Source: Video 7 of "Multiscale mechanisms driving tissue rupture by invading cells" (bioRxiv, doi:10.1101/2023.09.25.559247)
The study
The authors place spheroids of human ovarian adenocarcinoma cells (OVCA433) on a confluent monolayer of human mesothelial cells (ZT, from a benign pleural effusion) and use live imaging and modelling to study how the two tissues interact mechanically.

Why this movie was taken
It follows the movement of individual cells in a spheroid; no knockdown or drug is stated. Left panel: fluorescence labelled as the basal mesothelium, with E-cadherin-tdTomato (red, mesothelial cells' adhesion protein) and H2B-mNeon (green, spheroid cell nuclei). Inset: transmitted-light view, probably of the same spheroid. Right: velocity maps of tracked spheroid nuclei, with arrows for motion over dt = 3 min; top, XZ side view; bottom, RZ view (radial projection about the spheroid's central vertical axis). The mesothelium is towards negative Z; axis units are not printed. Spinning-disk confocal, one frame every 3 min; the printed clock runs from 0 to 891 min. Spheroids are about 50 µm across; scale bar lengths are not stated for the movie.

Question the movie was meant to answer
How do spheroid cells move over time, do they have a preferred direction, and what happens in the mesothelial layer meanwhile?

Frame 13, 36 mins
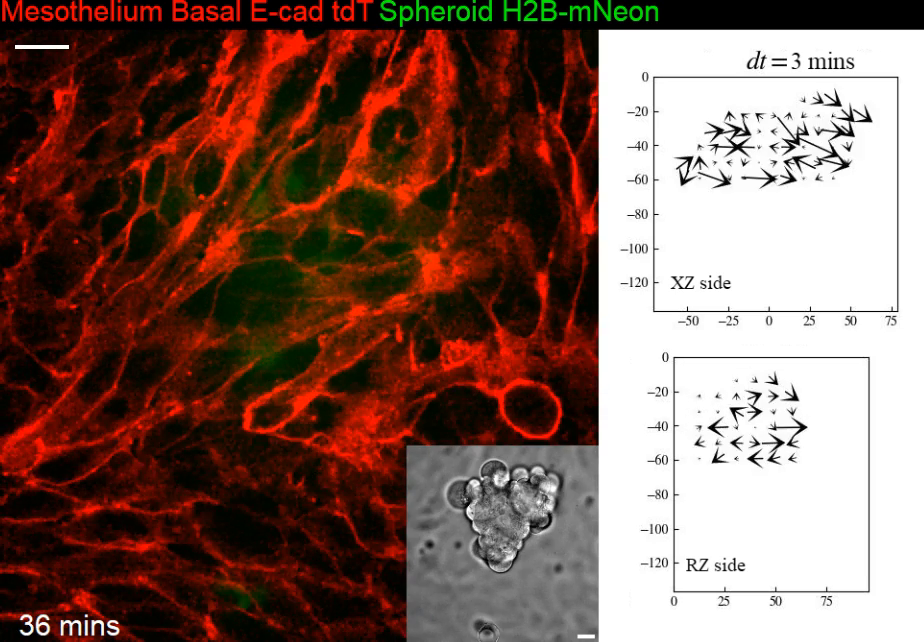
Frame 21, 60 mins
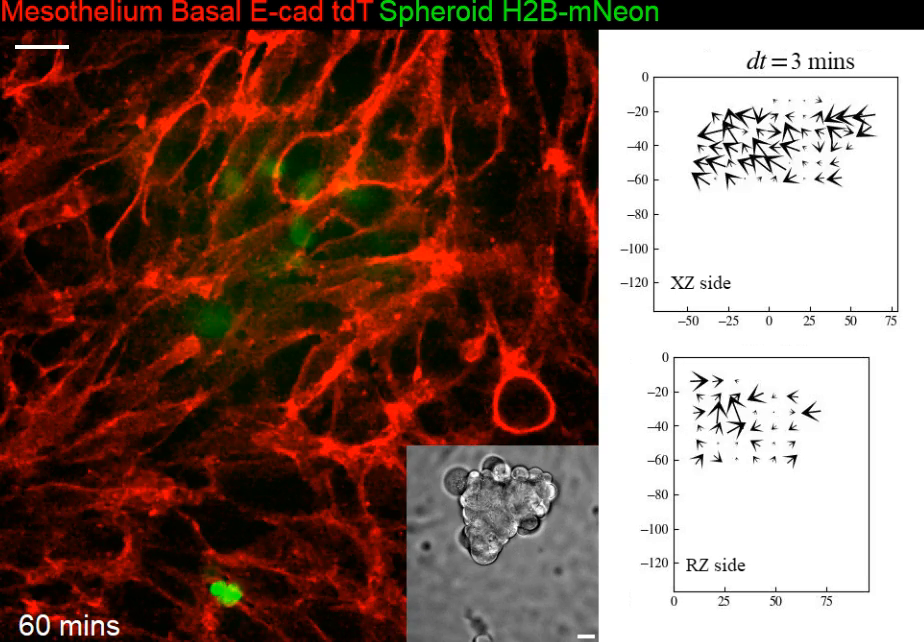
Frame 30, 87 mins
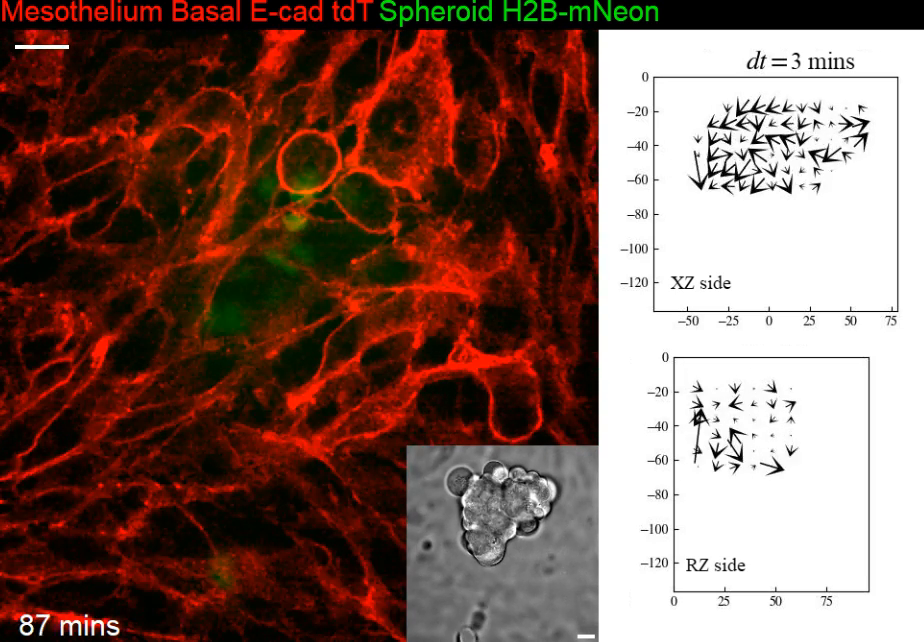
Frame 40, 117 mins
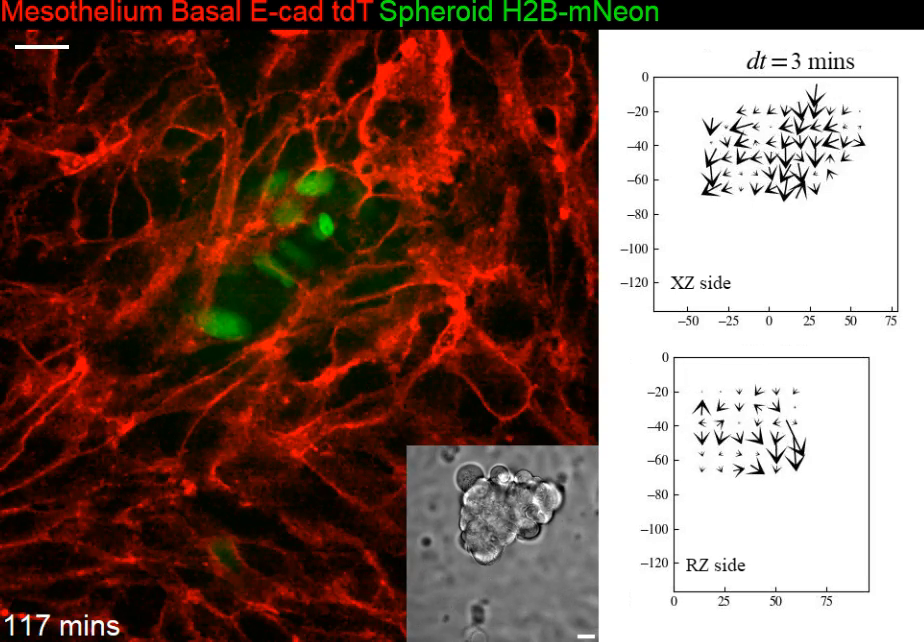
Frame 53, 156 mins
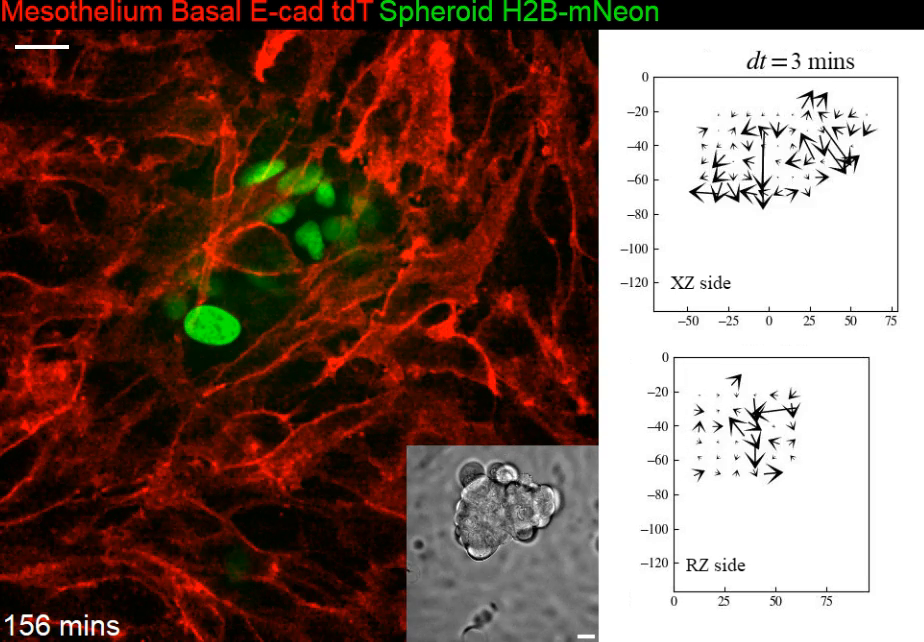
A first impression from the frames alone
First cancer nuclei reach the base where mesothelial cells have just divided. Seen: two adjoining mesothelial cells round up together (75-87 min) and divide within minutes of each other (about 90-96 min). From 96-117 min, H2B-mNeon nuclei sharpen at almost the same place, in or right beside the spot the larger rounded cell occupied. A second mesothelial rounding and division (174-207 min) happens between the two entry sites just as they merge. Established: mitotic rounding reduces the adherent footprint and remodels junctions. Inference: mitosis in the host sheet may act as a transient gate, so cancer cells enter when a host cell rounds rather than only by force. Pressing by the spheroid could instead cause both the divisions and the entry. One distant mesothelial cell also divides, so chance remains possible.

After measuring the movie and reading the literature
Cancer-cell entry beside dividing mesothelial cells: probably coincidence
Two lining cells under a cancer cell cluster divide just before cancer nuclei come into focus beside them, but those nuclei were already hovering there and a second cancer nucleus entered far away at the same time with no division seen nearby, so one movie gives no good evidence that division opens the gate.

The tests that would settle this, many spheroids with every mesothelial division mapped, z-stacks and mitosis-arrested sheets, cannot be run here. What follows is one spheroid in one plane, with two entry sites.

A spheroid must get through the mesothelium to reach the substrate below. The first reader saw two mesothelial cells divide and cancer nuclei appear at the same place minutes later, and proposed that host mitosis briefly opens the sheet.

The divisions are real. Two neighbouring cells round from about 60 min; one has split by 90 min and the other splits at 93-96 min. A third divides between the two groups of cancer nuclei at about 204-213 min. Cancer nuclei become sharp 22 px from the centre of the larger divided cell.

The sequence does not favour a gate. First, the nuclei were already there: blurred spots sit over the upper site by 36-51 min, before rounding, and their contrast rises and falls before any division, partly with whole-field focus jumps at frames 21, 25 and 29. Second, of two entry sites, one has no division nearby. That lower nucleus, at least 172 px from the first pair of divisions, sharpens over the same 108-126 min, with no rounding beside it in frames 1-46. Third, the dividing cell was not replaced: the nucleus comes to lie below its daughters, which keep continuous outlines. Fourth, rounded cells are common across the field. By a rough model chosen after the event, one of two sites would fall this close to the pair in 15-17% of draws.

Some measurements go the other way. The upper contrast climbs across the divisions while the lower stays flat, and leads it at frame 36. Small gaps flank both rounded cells. Local help is therefore not excluded.

Other movies add little. None of the four opened showed a division before an opening in sampled frames. Of three arrowed openings in Video 5, two come too early to test; the third opens without rounding at the site. In its fibronectin-knockdown panel several cells round with no arrowed opening, but knockdown itself blocks invasion.

The simplest account is that waiting cells sink at two places where junctions open, while mesothelial cells divide in the background. Movement towards the base, constriction and junction microvoids are in the paper; mesothelial mitosis is not mentioned in passages found or shown in Fig. 4 or Supplementary Fig. 3. Order and position are seen; the cause of entry is untested.

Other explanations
1. Mitotic gate: rounding of the host cell locally frees space. For: 1 of 2 entries is 22 px and 18 min from a division; upper contrast climbs over f30-35 while the lower is flat; small gaps flank the rounded cells. Against: nuclei present beforehand; 1 of 2 entries has no division nearby; chance 15-17% or more for one of two sites; rounding without an arrowed opening in the FN1-knockdown panel (confounded). About 0.1 as a local helper; as a requirement, spoken against by the lower entry so far as one plane shows.
2. Spheroid pressure or stretch triggers both rounding and entry. For: 3 of the 4 divisions used in a check lie under the spheroid. Against: rounded cells far from it by frames 1-25, e.g. (522,403) and (52,467), though these are not confirmed mitoses; (522,403) re-elongates without visibly dividing by frame 36. About 0.1. Untested.
3. Focus change alone. For: jumps at frames 21, 25, 29. Against: both nuclei stay bright and the cleared region grows afterwards. Explains the early flicker only; about 0.05.

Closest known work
Nearest paper opened: PMC10104879 (passages read): mitotic cells weaken matrix adhesion but strengthen adhesion to neighbours, which the authors say prevents delamination. Same: adhesion of a rounding cell in a layer. Differs: force spectroscopy, no invading cell. It gives both a reason for a gate (weaker base) and one against it (stronger junctions).
PMC4183660 (opened, searched for mitosis and division): breast cancer cells incorporate into endothelium; no passage on dividing hosts.
Akhmanova et al. 2022 Science 376:394 (title seen in the reference list; not opened, content from general knowledge): Drosophila macrophages enter tissue when a cell at the entry divides. Same: host mitosis as gate. Differs: immune cells in an embryo, tested with perturbations.
Abstracts only: PMC9106588 (focal adhesion disassembly at mitotic entry), PMC7132200 (E-cadherin lowered in mitotic rounding), PMC6497229 (spontaneous endothelial gaps), PMC6769856 and PMC12110144 (mesothelial clearance by spheroids).
Left as new: only an untested coincidence in one movie.

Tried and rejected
A check failed (missing module), a check ran out of memory, a check printed nothing: none used. The first ring detector accepted the ordinary cell mesh and was discarded; the stricter one still gave 97 tracks including interphase cells, so it is not a count of mitoses. The divisions in a check were chosen by eye; the fourth (298,372) is the least certain. Green tracks can hop between nuclei; the 'mid' track is not used. Video 5 controls: both openings are arrowed by 6 min, too early to test. Not done: full division census with space-time randomisation, and a 3D check.

